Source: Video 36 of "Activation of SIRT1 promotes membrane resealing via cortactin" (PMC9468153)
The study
The authors injure the plasma membrane of single cells with a laser and test how the deacetylase SIRT1, drugs that act on it, and the actin-binding protein cortactin affect membrane repair. They use mouse C2C12 myoblasts and myotubes, COS7 cells, and isolated mouse muscle fibers.

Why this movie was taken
The main text does not cite this video, so its treatment and exact cell type are unsure. It is probably a supplementary repair assay in C2C12 cells. The green signal is probably FM 1-43, a membrane-impermeable dye in the medium, used to monitor entry into injured cells. The red cross marks the laser injury point. In this assay a 1 µm × 1 µm area is irradiated at 405 nm, 15 times over 20 s. Confocal images are taken every 5 s for 20 s before injury, during or right after the injuries, and for 4 min afterwards. Single panel, 55 frames; no clock or scale bar is visible in the supplied frames.

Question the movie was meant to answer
Does the green signal in the targeted cell change after laser injury, and if so where, when and by how much?

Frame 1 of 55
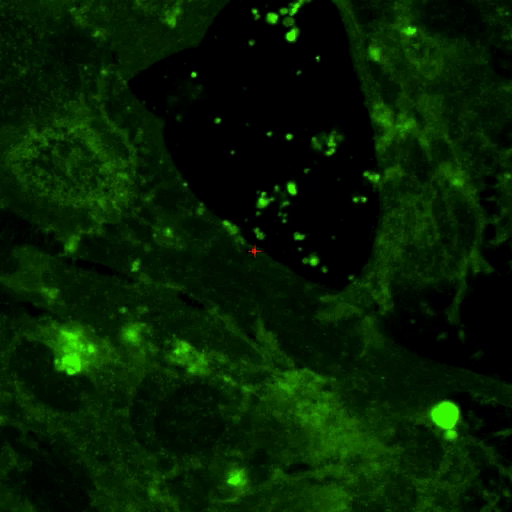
These flat, adherent cells, probably C2C12 myoblasts or myotubes, are being filmed just before a test of how well they reseal a torn plasma membrane. The intact bilayer keeps millimolar external calcium out of a cytosol that holds only about 100 nM. In other muscle-cell work, calcium rushing through a tear recruits annexins, dysferlin-bearing vesicles and cortical actin to close it within seconds to minutes.

The reporter is probably FM 1-43, which is almost dark in water, fluoresces in lipid and cannot cross an intact membrane. A breach would let it reach internal membranes, so local brightening would report entry, and a plateau would suggest resealing.

The target is the thin margin of a cell bordering a cell-free gap, where the cell appears intact: its edge is smooth and continuous, and the cytoplasm inside the injury mark carries only faint signal. A few bright patches already sit on the margin just beside the mark, so they cannot be read later as a repair patch. Neighbouring cells show a dim, reticulated signal around darker oval areas that are probably nuclei, plus brighter clusters, plausibly dye taken up by endocytosis into endosomes and lysosomes. The puncta in the gap are probably membrane fragments or vesicles left on the substrate. This pre-existing label means that injury must be judged as a rise above the baseline at the targeted margin.

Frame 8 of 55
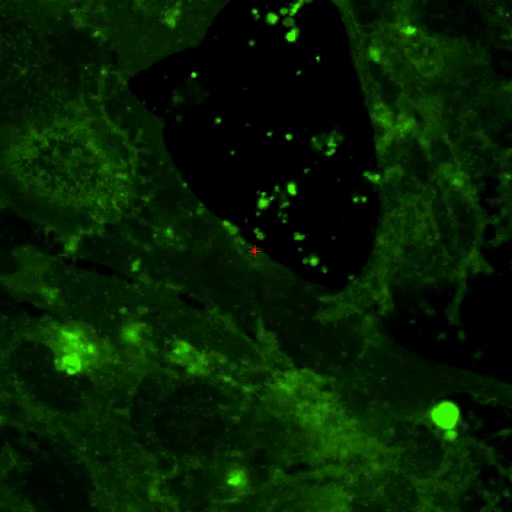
The targeted cell has probably just been breached and is letting dye in quickly. The margin beside the injury mark stays at baseline through frame 5. A glow then appears just inside the mark in frame 6, and by frame 8 the cytoplasm next to the wound is about 60% above its starting level in displayed brightness. The rise is confined to within about a third of a nuclear length of the wound. Flat areas of neighbouring cells stay within about 1%, which argues against a general drift in brightness.

If this is FM 1-43, the dye is passing through a tear and lighting up as it partitions into nearby internal membranes, probably ER and vesicles. That binding would hold back its spread and keep the first signal next to the wound. Calcium should be entering by the same route and starting repair, though nothing here reports it. Laser-induced autofluorescence could also give a local glow, but continued growth after irradiation would favour dye entry.

The cell edge has neither retracted nor visibly blebbed, so the damage looks confined, and resealing cannot be judged yet. In a domed neighbour with branched projections, the grainy rim begins to dim at the same frame as the injury, so either that cell or the optical section has shifted slightly.

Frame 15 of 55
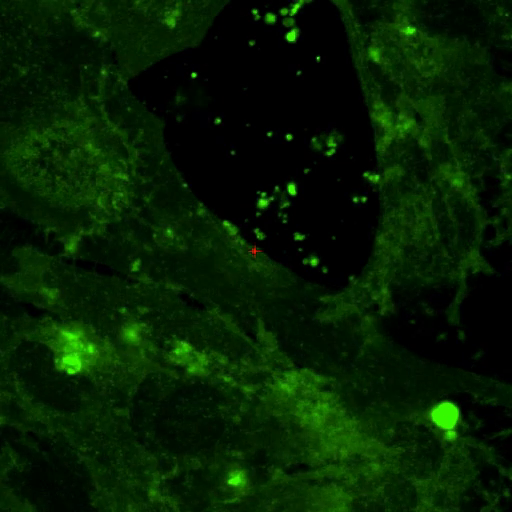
The targeted cell is filling with dye around the wound, in its steepest phase of uptake. Over about 35 s at the stated 5 s interval, the cytoplasm next to the wound goes from about 60% above its starting level to more than double it. A broad area of the cell around the wound is now about a quarter brighter than before injury. The signal extends along the margin to about two-thirds of a nuclear length and roughly half a nuclear length into the cytoplasm, while flat areas of neighbouring cells and the puncta in the gap stay nearly constant.

Most of this rise comes after the 20 s irradiation should have ended, which favours dye entry through a lesion over laser-induced autofluorescence. If this is FM 1-43, the signal fades with distance from the wound because entering dye is captured by the first membranes it meets and moves on only slowly. The rise next to the wound is slowing by the end of the interval, while the tissue farther in is still brightening steadily. Either the leak is shrinking or the nearest membranes are approaching equilibrium with the dye, and the two cannot yet be told apart.

The edge keeps its contour, so the cortex is probably still supporting the membrane. In the domed neighbour, the grainy rim continues to dim and contract slightly. Complete resealing cannot yet be inferred.

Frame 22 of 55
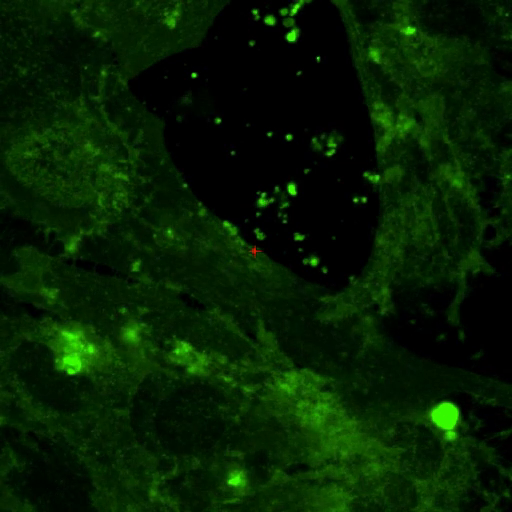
The targeted cell keeps taking up dye, but the increase has moved away from the wound. Over about 35 s at the stated interval, the cytoplasm next to the wound stays at just over twice its starting level, while the surrounding cytoplasm continues to brighten. The broad area around the wound goes from about 24% to 35% above its level before injury. The signal now reaches about a nuclear length along the margin and about two-thirds of one inward, and it begins to look finely streaked along the cell's long axis.

If this is FM 1-43, the level part beside the wound probably reflects nearby membranes in equilibrium with the dye, so it is not by itself a sign of closure. Dye is moving outward along internal membranes, probably ER and vesicles. Because the total in this optical section also grows, some dye is probably still entering, though more slowly than before. Redistribution from above or below the section could contribute.

The margin remains smooth, without retraction or visible blebs. Neither calcium nor the repair proteins can be followed, so the closure mechanism remains unknown. A grainy patch in a distant cell has also become about a tenth brighter than at the start. The targeted cell's dim tail between it and the wound stays at baseline, so this is probably not dye spreading from the injury.

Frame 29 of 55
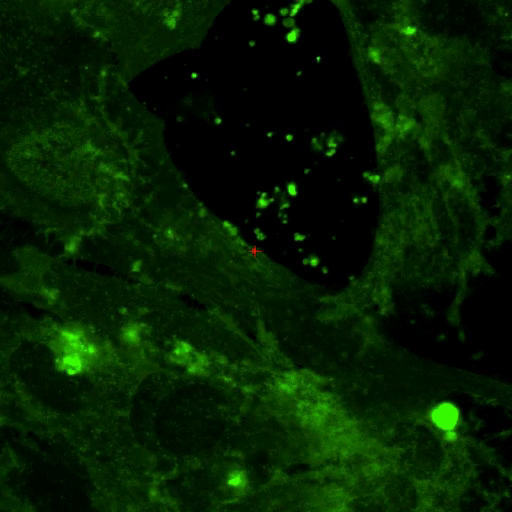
The targeted cell is still gaining dye, at a falling rate. Over about 35 s at the stated interval, the broad area around the wound rises from about 35% to 41% above its level before injury, roughly half the gain of the preceding interval. The cytoplasm right beside the wound stays level, and nearly all the increase lies farther along the margin and deeper in the cell. If the dye is FM 1-43, a shrinking or nearly closed lesion combined with slow spread through internal membranes would give this pattern. The signal beside the wound has been flat for nearly a minute, but the cell as a whole has not reached a plateau, so full closure is not yet shown.

The margin keeps its smooth contour, so no late loss of cortical support is visible. In the domed neighbour with branched projections, the grainy area shrinks by several per cent as its rim dims, while a ridge beside it becomes clearer. An optical section cutting nearer the top of the dome would look like this, through a change in cell shape or a small focus shift. Dye entry should instead brighten the cell, so this is not evidence that injury has spread.

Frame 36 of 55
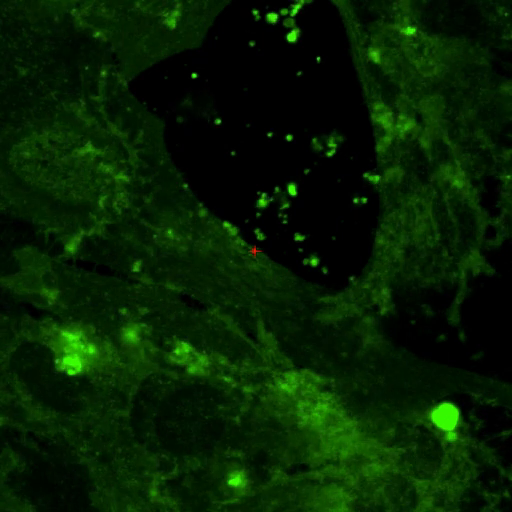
The targeted cell is approaching a plateau but has not reached it. Over another 35 s or so at the stated interval, the broad area around the wound rises only from about 41% to 45% above its level before injury. The gain is again in cytoplasm away from the wound; beside the wound the level is unchanged. If the dye is FM 1-43, entry through the plasma membrane is now probably very slow, and much of the remaining change could be dye already inside moving through internal membranes. The steady slowing fits a lesion that is closing or nearly closed, but it cannot separate active repair from a tear that was small from the start.

The small bright patches along the margin beside the wound, present before injury, keep their place and size, so there is no visible late build-up of membrane or shedding of vesicles there. In the domed neighbour, the grainy area shrinks further and the ridge beside it brightens by about a tenth. The puncta on the substrate stay equally sharp, which makes a change in that cell's shape at least as likely as focus drift.

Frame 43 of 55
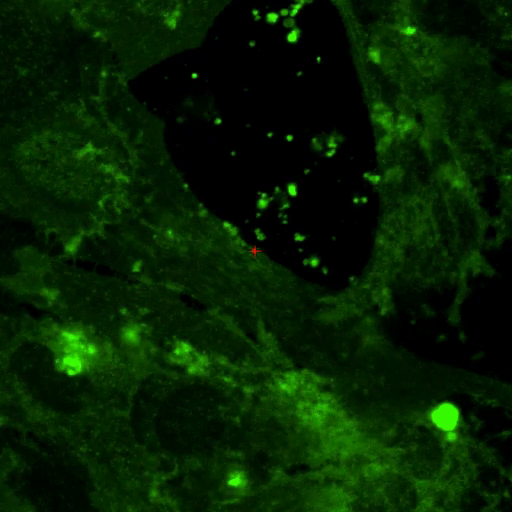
The targeted cell has almost stopped gaining dye. Over another 35 s or so at the stated interval, the broad area around the wound rises only from about 45% to 47% above its level before injury, and the small patches along the edge keep their positions. If the dye is FM 1-43, there is now little net entry, so the membrane is probably sealed or very nearly so. Beside the wound the signal has been level for about two minutes, yet it does not decline much. That does not mean the membrane is open, because dye bound to internal membranes would escape only slowly.

The domed neighbour shows the clearest difference: its finely grained area shrinks by about a tenth from the rim inward, while the branched projections keep their layout and the ridge brightens slightly. The optical section probably grazes the upper membrane over a raised part of this cell, so a change in its height or a focus shift would move the grazing zone inward. Dye entry through a wound should instead brighten a cell. The grainy patch in the distant cell also keeps brightening steadily, with no slowing to match the targeted cell, so it probably has a separate cause.

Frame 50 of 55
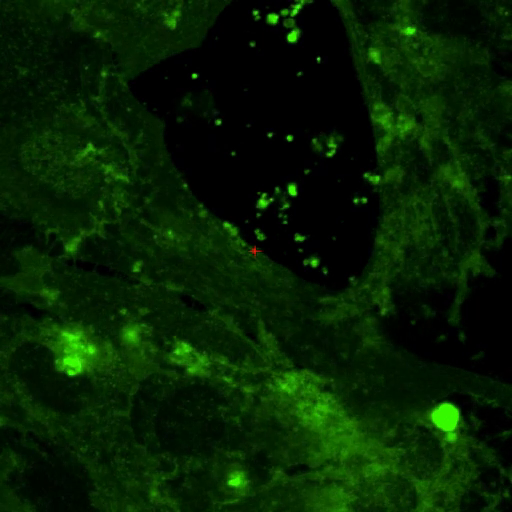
The targeted cell now holds a true plateau: over another 35 s or so at the stated interval, the broad area around the wound changes by only about 1%, staying near 48% above its level before injury, and the edge and its small patches stay in place. If the dye is FM 1-43, net entry has stopped within the precision of the frames, near the end of the planned recording. A sustained leak should still be adding visible dye to membranes farther from the wound, where the signal is far from the level reached beside it, so any lesion is probably sealed. Equilibration of the reachable membranes with the dye outside is a weaker alternative. Uptake was substantial and spread well beyond the margin, which argues against a negligible tear.

In the domed neighbour, the finely grained area becomes smaller again by about a tenth and also slightly fainter, while the projections barely move. Shrinkage from its rim fits an optical section cutting nearer the top of a domed cell surface, through a change in cell height or focus, better than dye loss or injury.

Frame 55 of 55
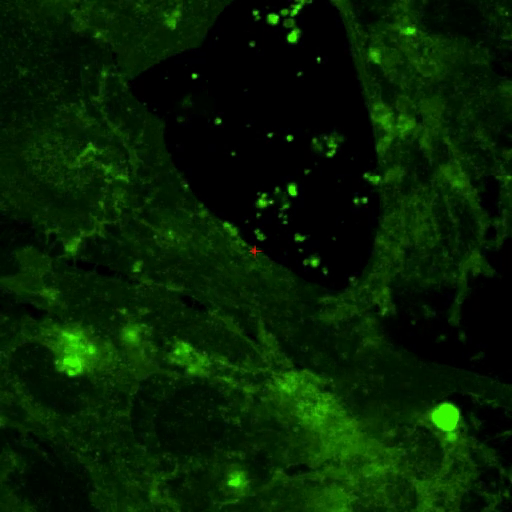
The targeted cell ends the recording with its barrier apparently intact: over the last 25 s or so at the stated interval, the signal neither grows nor spreads, with at most a slight fall beside the wound, and the edge and its small patches hold their places. If the dye is FM 1-43, the cell took up dye fast at first, then at a steadily falling rate as the signal spread, and almost none over about the last minute. That course fits a lesion that closed gradually and stayed closed. The slight late loss beside the wound could be bleaching or continued redistribution. Without a calcium-free or identified untreated comparison, neither the mechanism nor any drug effect can be judged.

The domed neighbour's finely grained area shrinks and fades further, with the same inward movement of its rim as before. A faint fragment in the cell-free gap flickers from frame to frame, as it has throughout, so it gives no evidence about focus and probably moves loosely on the substrate.

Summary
An intact plasma membrane excludes FM 1-43, the probable reporter here. A tear lets the dye in to bind internal membranes and fluoresce, and resealing stops further entry. The times below assume 5 s per frame; a pause during irradiation would lengthen them.

The targeted cell, probably a C2C12 myoblast or myotube, held its baseline through frame 5 (20 s). Signal then appeared just inside the injury mark in frame 6 (25 s) and rose steeply, more than doubling beside the wound by frame 15 (70 s) and levelling there soon after. Farther away it kept rising: a broad area of the cell around the wound was about 24% above its starting level at frame 15, 35% at frame 22, 41% at frame 29, 45% at frame 36 and 47–48% from frame 43 (210 s) on. Uptake therefore slowed steadily while dye spread along the margin and into the cell, and reached a plateau only about three minutes after injury.

The margin neither retracted nor visibly blebbed. The cell probably closed its lesion gradually, although equilibration of reachable membranes with the dye could also flatten the curve. Calcium and repair proteins were not reported.

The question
The movie answers this: the signal in the targeted cell does rise, first just inside the margin at the injury mark and then about a nuclear length along it and well into the cytoplasm. Frames 1–5 show the baseline, frames 6–8 the onset, frames 8–15 the steepest rise, frames 15–43 slower gain away from the wound, and frames 43–55 the plateau. In displayed brightness, the level beside the wound peaks at a little over twice baseline, while the broad area gains just under half; flat areas of neighbours change by only about 1%. The signal stays dimmer than the endosome-like clusters in neighbouring cells. Growth after irradiation favours dye entry over autofluorescence. A companion movie of an elongated cell (Supplementary Video 35) follows a similar course, levelling beside the wound while farther cytoplasm keeps brightening, so this pattern is not peculiar to this cell. In an earlier C2C12 study using this assay with FM1-43, control myotubes resealed, whereas dye persistently entered myotubes given a SIRT1 inhibitor (PMC6594621). The plateau here looks more like resealing than like persistent entry, but treatment, dye and cell type are unconfirmed, so the movie cannot show whether SIRT1 or cortactin affected repair.

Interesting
First, the later signal near the wound looks streaked along the cell's long axis, as it also does in the companion movie. Dye may be moving through ER or other membranes aligned with the cytoskeleton. Confidence is moderate for the streaks and low for the cause; ER and actin markers, with intensity profiles along and across the cell, would test it.

Second, a nearby domed cell's grainy area is steady through frame 5, then starts to change in the very frame where the wound signal appears: its rim dims and moves inward until the area is little more than half its initial size, while ridges become clearer. An optical section rising relative to the dome explains the look. Focus drift is possible, but the substrate puncta stay about equally sharp after the first frames. The timing leaves open a real change in cell height, perhaps a contraction or flattening triggered by the injury. A grainy patch in a more distant cell brightens by about 40%, nearly linearly from about frame 14, without any signal linking it to the wound; a rising upper membrane or slow dye uptake could explain it. Confidence in the causes is low; Z-stacks, a calcium reporter and unirradiated controls would separate them.

Third, most puncta in the cell-free gap stay nearly fixed, suggesting membrane fragments or migrasome-like vesicles left by migrating cells. Confidence is low; tetraspanin-4 labelling and filming beforehand would test it.

